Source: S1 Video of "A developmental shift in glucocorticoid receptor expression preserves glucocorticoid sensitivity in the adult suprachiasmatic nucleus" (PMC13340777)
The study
The authors ask which SCN cells express the glucocorticoid receptor as the mouse develops, and whether the adult SCN can sense glucocorticoids. One part uses two-photon calcium imaging of acute 250 µm SCN slices from C57BL/6J mice aged 20-27 days, perfused with control solutions, corticosterone or blockers.

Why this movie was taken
It is an example recording from the calcium imaging, where the authors sort signals by cell shape and by how the signal changes over time. Cells are loaded with Fluo-4-AM, a dye that gets brighter when intracellular calcium rises. The movie appears false-coloured, from dark blue (dim) to yellow (bright). It is a single panel and, by the methods, a single plane 30-60 µm below the slice surface, imaged at 1 frame per second. The printed clock runs from 0 to 200 s. Scale bar 10 µm. The caption does not say which solution was perfused.

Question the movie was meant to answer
Does the calcium signal change during the recording and, if so, where and with what time course?

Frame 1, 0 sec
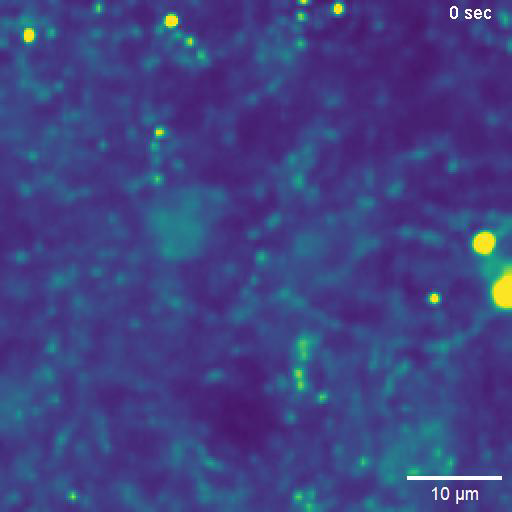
The SCN is a dense network of small neurons interwoven with astrocytes. Its neurons keep time through clock-gene feedback loops and daily rhythms of firing, and calcium links membrane activity to transcription and transmitter release. In neurons, calcium enters mainly through voltage-gated and glutamate-gated channels. Astrocytes rely more on release from the endoplasmic reticulum, giving slower rises that can stay within single processes. Speed alone will not separate them: in rat SCN slices loaded with Fluo-4-AM, spontaneous calcium spikes lasted 5-60 seconds and came mostly from neurons, probably because the dye buffers calcium (PMC2835761). The adult clock's resistance to glucocorticoids was long put down to loss of their receptor, but a recent study detected the receptor in adult SCN neurons and glia (PMC12662659). The experiment asks whether any adult cells respond to corticosterone, and Fluo-4 is the readout.

At time zero, most of the tissue looks quiet. One cell body, roughly 6-8 µm across, holds modest, diffuse Fluo-4 signal, and a smaller, fainter profile lies nearby. Around them, thin processes cut by the focal plane appear as spots and beaded strands, probably astrocytic branches and neurites. The darker rounded areas may be somata that took up little dye. The saturated round bodies at the edge of the field are possibly damaged, calcium-overloaded cells or trapped dye. Because Fluo-4 brightness also depends on loading, this frame sets only a baseline, and cell identity must come mainly from shape.

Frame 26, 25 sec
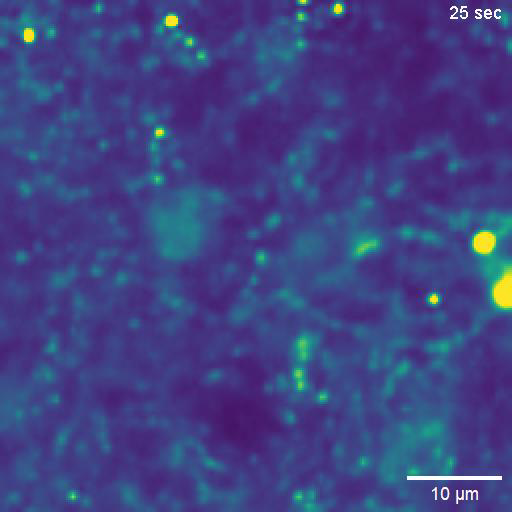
A short segment of one fine process has fired a local calcium transient and is already past its peak. The segment, about 3 µm long and lying beside the small, faint cell profile, creeps upward for about 18 seconds. Its Fluo-4 signal then climbs over four seconds to more than twice its starting level at 23 and has begun to fall by 25. A neighbouring stretch of process brightens with it, and the processes near the saturated bodies at the field edge rise weakly, peaking near 25. The activity may therefore be passing outward along a shared arbor, though these later rises are small. Structures elsewhere hold still, so this is calcium rather than tissue drift.

A build-up over several seconds in a stretch of process fits an astrocytic microdomain. IP3 receptors on the endoplasmic reticulum could release the calcium, but in other brain regions many such events in fine processes persist without the main astrocytic IP3 receptor and use mitochondrial release or entry through channels such as TRPA1 (PMC8533159). A neurite is still possible, since repeated firing could also build up over seconds. The larger cell body has not changed, so there is no sign of somatic activation there. The trigger could be spontaneous or the perfused solution.

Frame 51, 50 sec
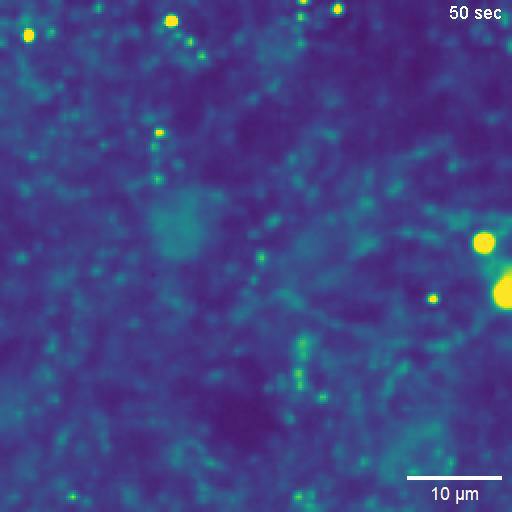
The process segment clears its first calcium rise, then fires a second, smaller one before returning close to rest. Fluo-4 in this short stretch has lost half its excess by about 27 seconds. It jumps again by about a quarter between 39 and 41, then fades to near its starting level by 50. Only a few sites change at 41, so this is a real second release rather than a change of focus.

The saturated body at the field edge and the processes beside it brighten at 40-41 too, roughly 10-15 µm from the segment, and those processes are rising again at 50. The edge structure is therefore not just inert trapped dye. Near-simultaneous rises at two sites could mean a shared input or a connection outside this plane, or simply coincidence.

Recovery reflects SERCA pumps returning calcium to the endoplasmic reticulum while plasma-membrane pumps and exchangers export the rest. The quick partial recovery followed by another release fits an astrocytic microdomain whose store was not emptied, though bursts of firing in a neurite could look the same.

The larger soma does not respond, so activity stays in fine processes. These events cannot show whether the perfused solution triggered them.

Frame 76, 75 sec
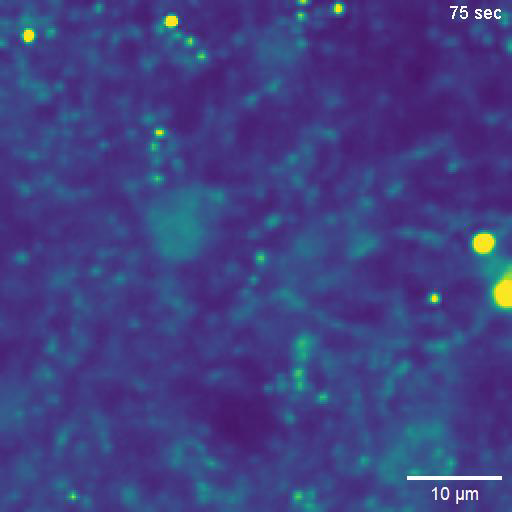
Calcium activity continues as sparse, local transients in fine processes, while both soma profiles stay quiet. The processes beside the saturated edge bodies peak at 51 seconds, about two-thirds brighter than five seconds before, return by 54-55 and flare more weakly near 67. The segment that fired earlier has a small third rise at 63. At about the same time, a process more than 10 µm from the larger soma on the side away from the neighbour brightens by about half and recovers by 70, and a spot within a faint, granular profile near the field edge rises by about a third.

These changes occur in separate places while structures between them stay put, so they are calcium events rather than one focus wobble. Each lasts from a few seconds to about fifteen and stays within a few micrometres, as expected of astrocytic microdomains or of neurites firing independently. Repeated flares at the same sites suggest that each site's store refills within tens of seconds, or that its input recurs.

Whatever is being perfused, this plane shows no synchronous cell-wide rise so far. Scattered activity of this kind fits spontaneous signalling, but a delayed or sparse response remains possible.

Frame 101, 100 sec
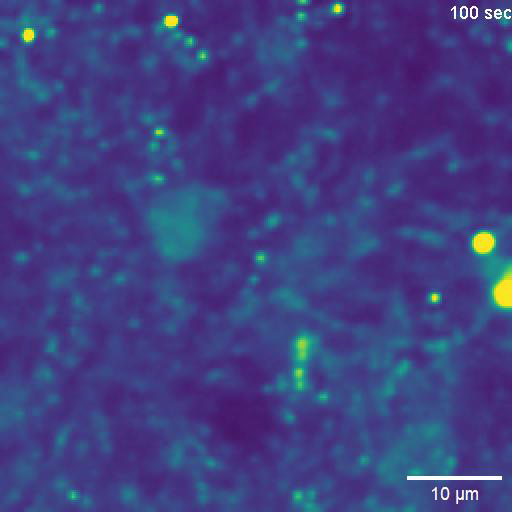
Another stretch of process fires two brief calcium transients. It is a beaded length of about 5 µm next to a dark, rounded area that is probably a poorly loaded soma. Its Fluo-4 signal stays nearly flat until about 88 seconds, peaks along the whole stretch at 92, falls back over the next few seconds and peaks again at 100. Each peak lasts only a second or two and the surrounding processes barely change, so a focus shift is an unlikely cause. Such short events in a beaded process fit brief firing in a varicose neurite at least as well as small releases from an astrocytic store.

Earlier in the interval, a thin process on the far side of the dark area also flares, rising by about a third to 77 seconds and recovering within a few seconds. The segment beside the small, faint profile drifts down from its last weak rise to its resting level.

Neither soma shows a clear rise, so activity remains local. The sites fire at different times, which suggests that each is driven separately.

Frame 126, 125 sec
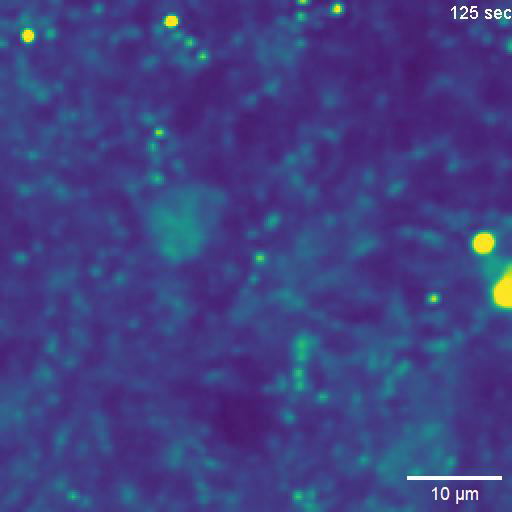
The process segment beside the small, faint profile has another calcium transient, weaker than its first. Its Fluo-4 signal is low until about 108 seconds, climbs gradually, peaks near 117 and is back near rest by 123. Neighbouring processes change much less at the peak, so a focus shift alone is unlikely. After rises at 23, 41 and 63 seconds, this makes the segment a repeatedly active site, with gaps of about 20 to 55 seconds. Its store may refill and its release channels recover between events, as expected of an astrocytic microdomain, or its input may come back at irregular intervals, as in a neurite that fires in bouts. The smaller, slower rise may reflect a weaker trigger or less release.

The beaded stretch has dimmed by 104 seconds and stays lower apart from small fluctuations, so its brightening was brief.

The larger soma becomes more uneven inside, brighter toward its lower part, but a slight change in optical section could explain this. Activity still looks local, with no network-wide response.

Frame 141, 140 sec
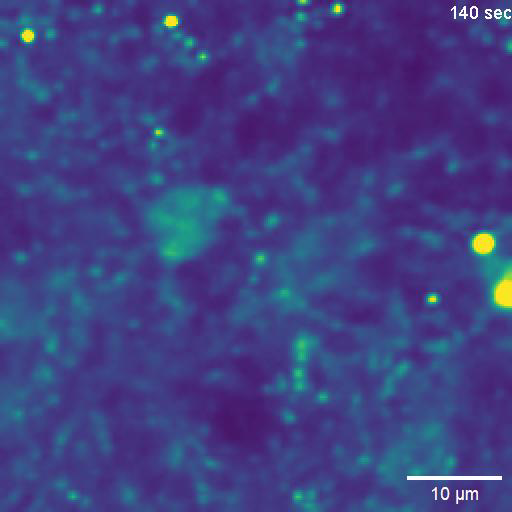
The larger cell body now begins its first clear calcium rise, so activity is no longer confined to fine process segments. The start is staggered: a spot at its upper corner, probably the base of a process, brightens slightly by 135 seconds and clearly by 138. The soma stays near baseline until 138, then its Fluo-4 signal climbs by 140, most strongly at the lower pole. About 13 µm away, an angular process beside the small, faint profile also starts to rise by 140, so a neighbouring cell is beginning to respond at nearly the same moment. Most other processes hold steady, so focus shift alone is unlikely.

Calcium release may have begun in the process and spread into the soma, as often happens in astrocytes. The cell's angular outline and the corner's lead favour an astrocyte, but a neuron starting to fire could also rise this fast.

A diffuse patch at the edge of the field, more than 15 µm away, leads both cells. It rises from about 134 seconds, doubles by 139 and is already slipping back at 140. Its signal fades smoothly toward the larger cell and peaks in the same second along the way, so no travelling wave is visible. A shared trigger, signalling outside this plane or coincidence all remain possible.

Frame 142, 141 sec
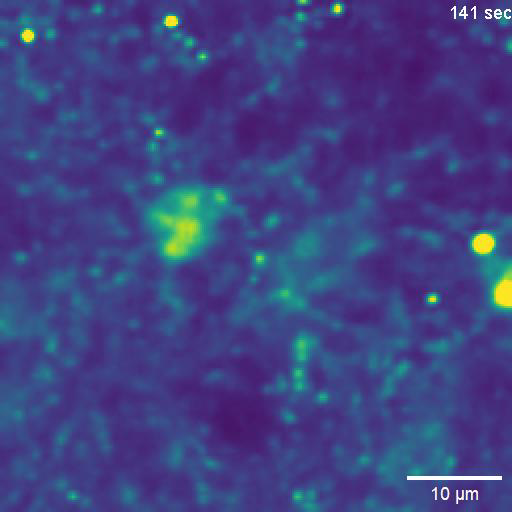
The larger cell body is now in the steep phase of its calcium rise, and its neighbour is joining in. Within one second, Fluo-4 signal increases across the whole soma, most strongly in a branched central region reaching the lower pole. The corner spot that led the event brightens less, so the soma has overtaken it. The neighbour's small profile and the angular process beside it also brighten, still well below the larger soma. Many other beads and processes barely change, which rules out a focus shift as the main cause.

A slow lead followed by a sudden jump suggests a threshold process. In an astrocyte, calcium and IP3 could make receptors across the endoplasmic reticulum open together; in a neuron, a burst of spikes could open voltage-gated channels. This speed weakens the earlier lean toward an astrocyte. The branched pattern was already faintly present at 140 seconds, so it may partly reflect where dye or organelles are concentrated rather than separate release sites.

The distant diffuse patch is past its peak. Two cells rising almost together, with no front between them, fit a common input as well as rapid signalling from one to the other.

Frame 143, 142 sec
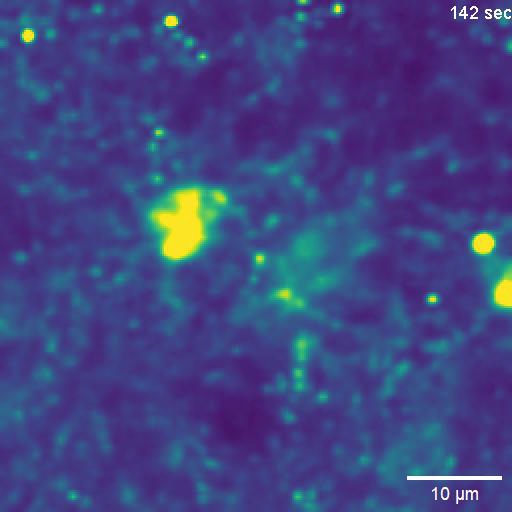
The larger soma is still releasing or admitting calcium faster than its pumps can clear it, and the neighbour's rise becomes strong. Fluo-4 signal in the central and lower soma reaches the top of the display, so the true peak is hidden and the sharp lobes partly reflect that ceiling. The cell's rim and corner spot rise less, probably because they hold less dye or fewer release sites.

About 13 µm away, the small, faint profile and the fine processes around it brighten together, most strongly in the angular process that began to rise at 140. This is a different site from the segment that fired alone at 23 seconds. The neighbour therefore starts within about a second of the soma, although it climbs more slowly. Its spoke-like arrangement suggests an astrocyte partly in this plane. Calcium or IP3 passing through gap junctions, or released ATP, could link the two at such a speed, but no continuous front crosses between them, so a shared input fits equally well. The distant patch is fading, so the active region now centres on these two cells.

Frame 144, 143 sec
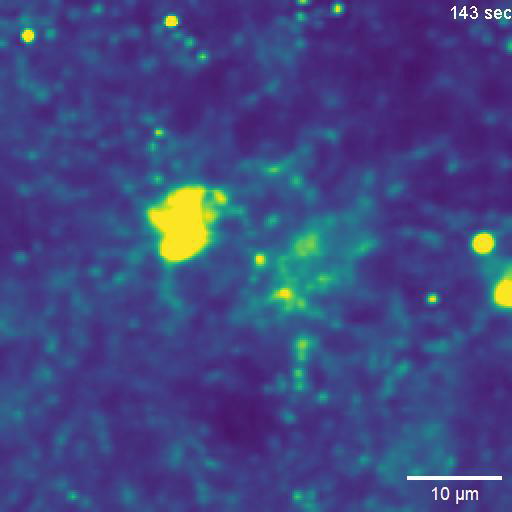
Calcium is now filling the rest of the larger soma and entering its processes. The soma's rim, which lagged a second ago, reaches the display ceiling, so it was mostly delayed or dimmer rather than unable to respond. The spot on its flank, the corner spot and a thin branch curving from the corner toward the neighbour also brighten. Diffusion from the soma and further release from stores could both carry calcium outward, though saturation hides how much the centre still rises.

The neighbour strengthens too. Its small soma-like profile becomes brighter and angular, and a mesh of fine processes rises with it. Its brightest part is the angular process about 5 µm from the profile, which also began early. The segment that fired alone before lies about 10 µm from that process and joins in more modestly, below its own earlier peak. It may belong to this cell and now take part in a cell-wide event, or it may be a separate process receiving the same drive. The mesh favours an astrocyte here; the larger cell's branching leans the same way less firmly.

The tissue between them shows no continuous front, and the distant patch keeps fading, so coupling and shared input remain open.

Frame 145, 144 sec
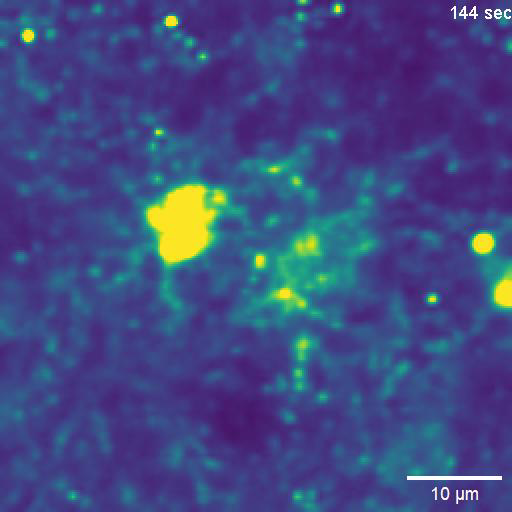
The calcium rise is still spreading in both cells, now mainly outward into processes. In the larger cell, Fluo-4 signal on the soma's flank merges with the saturated body, the gap beside the corner spot partly fills, and the process below the soma brightens further. The soma's apparent widening is more of its edge reaching the display ceiling, not swelling. Diffusion and further store release could both feed these edges.

The neighbour climbs more gradually. Two brighter spots emerge within its soma-like profile, perhaps local release sites or calcium-rich cytoplasm around organelles, while the nearby mesh strengthens and extends along thin branches. A beaded strand beyond it, curving past a dark, probably poorly loaded soma, also brightens, as does an isolated spot between the two cells. These may be branches of either cell or of a third one.

Such broad recruitment of fine processes strengthens the astrocyte reading for the neighbour. Sites brighten in scattered places rather than as an advancing front, and the distant patch continues to fade, so the link between the cells remains unresolved.

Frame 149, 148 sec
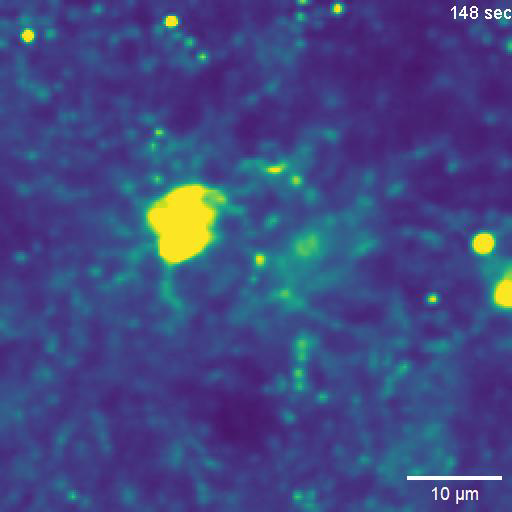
The two cells now part ways: the neighbour is already clearing its calcium while the larger soma stays high. The neighbour's soma-like profile and mesh hold near their peak to about 146 seconds, begin fading at 147 and drop clearly by 148. The segment that fired alone earlier falls with them. Nearby structures stay sharp, so this is recovery rather than lost focus. Release has probably ended, and pumps and exchangers can empty thin processes quickly because they have much membrane for little volume.

The larger soma's core remains at the display ceiling, so a slow decline there would be hidden. Its corner spot, which led the rise, steadily dims, and one shoulder slips below the ceiling by 148, perhaps the first sign of decay. The process below it stays raised, as does a bright process between the two cells, which suggests that this process follows the larger cell rather than the neighbour.

Sustained calcium in one cell does not keep the other elevated, which fits a brief signal or shared input better than continuous strong coupling. The neighbour's cell-wide event lasts about six seconds at half height, similar to the main peak of the first local event, so duration alone cannot identify the cell type.

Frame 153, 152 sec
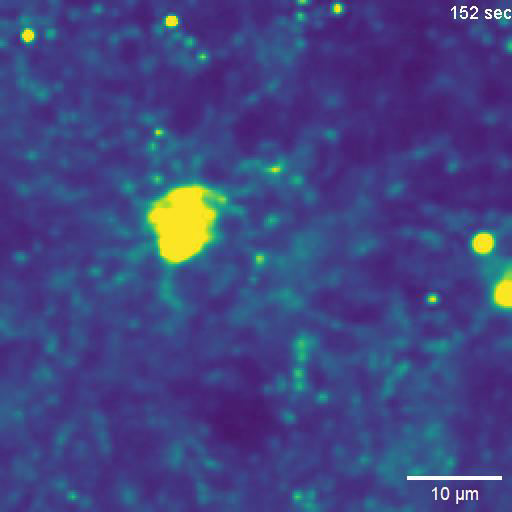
The neighbour has almost finished clearing its calcium, while the larger cell has only begun. The neighbour's soma-like profile loses most of its excess Fluo-4 signal by 149-150 seconds, then fades more slowly and is barely distinguishable by 152. Its mesh and the segment that fired alone earlier decline with it. Such a shared decline suggests that release stopped across the cell, leaving SERCA and plasma-membrane pumps to restore resting calcium. A bright process between the two cells outlasts the profile, dimming mainly at 152, so it may belong to another compartment or cell.

The larger soma's core stays at the display ceiling, but its dimmer shoulder widens slightly and parts of its edge retreat. This is early decay, not shrinkage. The process below it remains raised, fading little. Continued IP3-driven release, store-operated entry or prolonged firing could sustain this calcium, and a thick soma with less membrane per volume also clears slowly. More than ten seconds of elevation rules out a single spike, but not a burst.

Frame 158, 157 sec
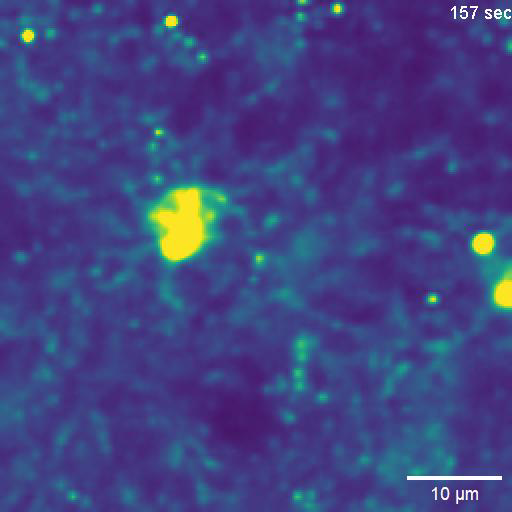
The larger cell is now clearing calcium faster than it is being supplied, and recovery extends across its soma. Fluo-4 signal falls below the display ceiling first along the upper shoulder and both flanks. The still-saturated area narrows steadily to a branched core reaching the lower pole, while the soma's dimmer outline stays in place. Release or entry has probably weakened, letting SERCA and plasma-membrane pumps gain ground.

The surviving core resembles the pattern that brightened most at 141 seconds. Regions that saturate first and desaturate last may simply hold more dye or organelles, which strengthens that explanation over separate release sites. Better clearance near the membrane could add to the edge-first decline.

The process below the soma loses about a third of its remaining excess, and the bright process between the two cells loses half of its peak excess by about 154 seconds and three-quarters by 157. Both decline with the larger soma, so they may belong to it. Several fine branches still radiate from the soma, which favours an astrocyte. The slow decay by itself does not, since Fluo-4-loaded SCN neurons can also show calcium spikes of up to a minute (PMC2835761). The neighbour has just stopped falling and may be starting a new, slight rise.

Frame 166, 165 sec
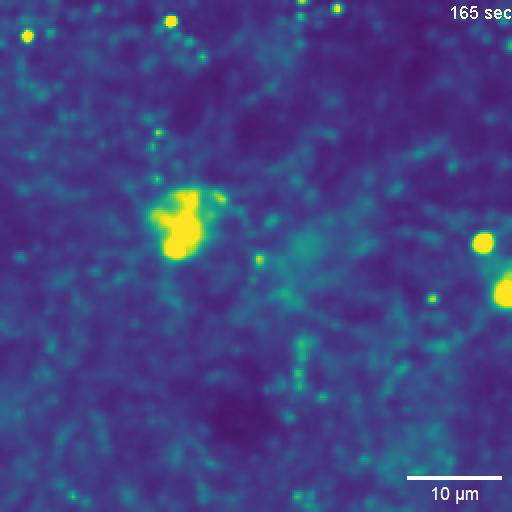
The neighbour is in a second calcium rise while the larger cell keeps recovering, so the two cells now move in opposite directions. The neighbour's soma-like profile reached its low point near 154 seconds, then climbs gently and steadily to 165, with the nearby mesh and an angular process rising alongside it. Nearby spots stay sharp and the larger soma is dimming, so a focus shift is unlikely. This rise is so far weaker and much slower than the one at 142 seconds. Partly refilled stores or less IP3 could explain that, as could slow calcium entry. Because it begins while the larger cell declines, it is probably generated within the neighbour or driven by another input.

The larger soma's saturated core narrows further, especially at its flanks, and the process below it has lost most of its excess Fluo-4 signal. The corner spot stops falling near 158 and brightens again to 165 as the adjacent soma dims. This probable process base is therefore gaining calcium on its own rather than merely clearing slowly, unless a process of another cell crosses there.

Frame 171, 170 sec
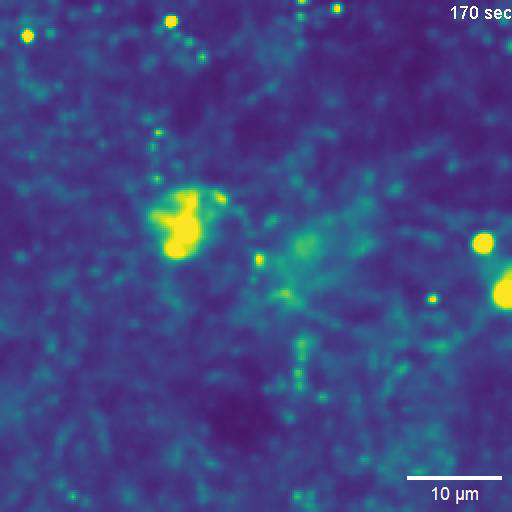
The neighbour's second calcium rise is gaining strength and now involves much of its visible arbor. After a slow climb since about 155, its soma-like profile brightens faster from 167 to 170, together with the angular process on one side, a branch on the other and the diffuse mesh between them. These parts climb with no clear order, so calcium is probably being released at many sites in one cell rather than travelling from one starting point. The climb has already taken about fifteen seconds, against about five from start to peak for the first event. Weak IP3 production that gradually recruits receptors could explain this, as could slow entry from outside. The soma-and-mesh pattern further supports an astrocyte.

The larger soma keeps clearing calcium, but slowly: its saturated core thins and a notch forms above the lower lobe. The isolated spot between the cells brightens clearly and in step with the neighbour, as it did in the first event, so it probably belongs to that cell or shares its drive. The larger cell's corner spot rises only a little.

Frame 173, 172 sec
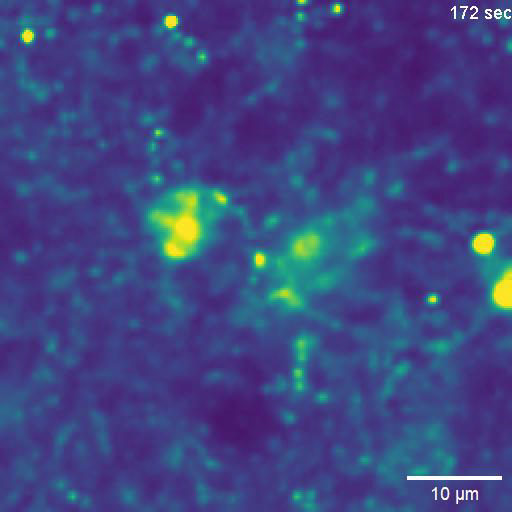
The neighbour's calcium rise speeds up as the larger soma's recovery becomes easier to see. In the neighbour, the soma-like profile gains more Fluo-4 signal in these two seconds than in any recent pair, while the angular process and side branches brighten more modestly. After a ramp of about fifteen seconds, this steepening fits calcium-induced recruitment of more IP3 receptors, though stronger entry from outside could do the same. Two brighter lobes reappear within the profile, as at 144 seconds, so they probably mark fixed dye- or organelle-rich cytoplasm rather than chance release sites.

In the larger soma, the upper arm and flank drop below the display ceiling, and the saturated core breaks into a central region and a lower lobe. Pumps are outpacing supply throughout, but the apparent acceleration partly reflects signal leaving saturation.

The isolated spot between the cells brightens further, again in step with the neighbour. Two matching events make it likely that the spot is one of the neighbour's branches, or a process driven by the same input.

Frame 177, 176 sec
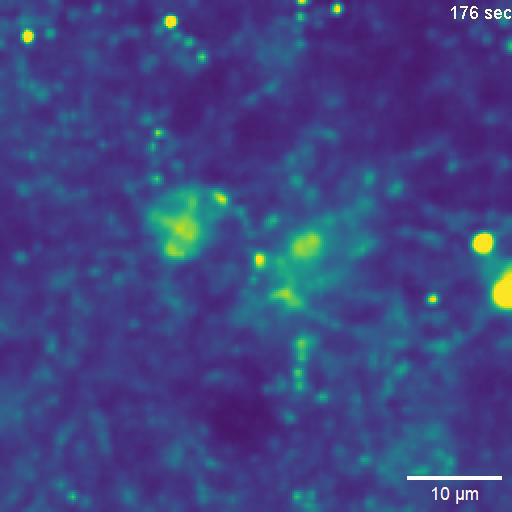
The larger soma has entered a clear, cell-wide recovery, while the neighbour's second rise reaches a plateau. In the larger soma, the last saturated regions shrink and drop below the display ceiling by about 174-175 seconds, and Fluo-4 signal keeps falling to 176. The upper arm and flank, already below the ceiling at 172, dim as well, so this decline is genuine and not just signal leaving saturation. Supply has probably largely stopped, leaving SERCA and plasma-membrane pumps to dominate. The branched pattern persists as it dims, again pointing to fixed differences in dye or organelles. Elevation for more than 35 seconds is compatible with an astrocyte or with a prolonged neuronal calcium spike, so it does not decide the cell type.

The neighbour's soma-like profile gains signal until about 174, then levels off, and its angular process slips back slightly after 174. Release or entry is probably now balanced by clearance. The isolated spot between the cells reaches its plateau at the same time, in keeping with a link to the neighbour. The larger cell's corner spot and the thin branch leading from it stay raised while the soma falls, so that process follows its own time course.

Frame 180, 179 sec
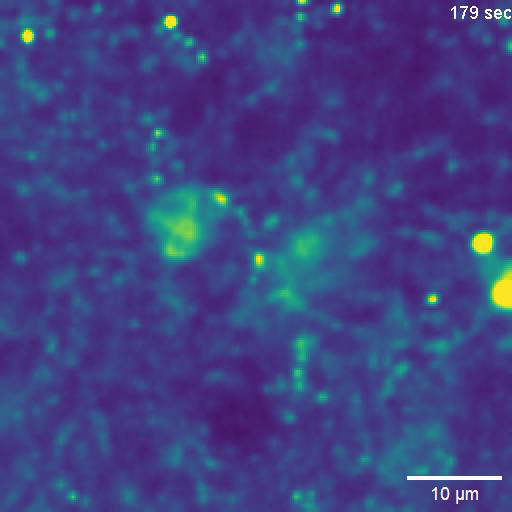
The neighbour has tipped from its plateau into recovery, so both cells are now lowering calcium, but at different speeds. Its soma-like profile and angular process start to dim by 177 seconds, and the profile has lost about 40 percent of its excess Fluo-4 signal by 179, with the mesh and side branches fading alongside. Nearby beads stay sharp, so this is not lost focus. The plateau seen from 174 to 176 was therefore a brief peak.

The second rise took nearly twenty seconds, and its fall is quick but somewhat slower than after the first, abrupt event, when the profile lost about 60 percent in the same time. Trigger strength and receptor recruitment probably set the rise. Pumps and exchangers limit the fall, perhaps against some lingering supply this time. Near-simultaneous dimming suggests that release or entry weakened across the whole cell.

The larger soma dims only modestly, perhaps because of its bulk or some lingering supply. The isolated spot begins to fade after the neighbour but more slowly, as a small, dye-rich branch might. The corner spot stays bright, so its calcium remains independent of both somata.

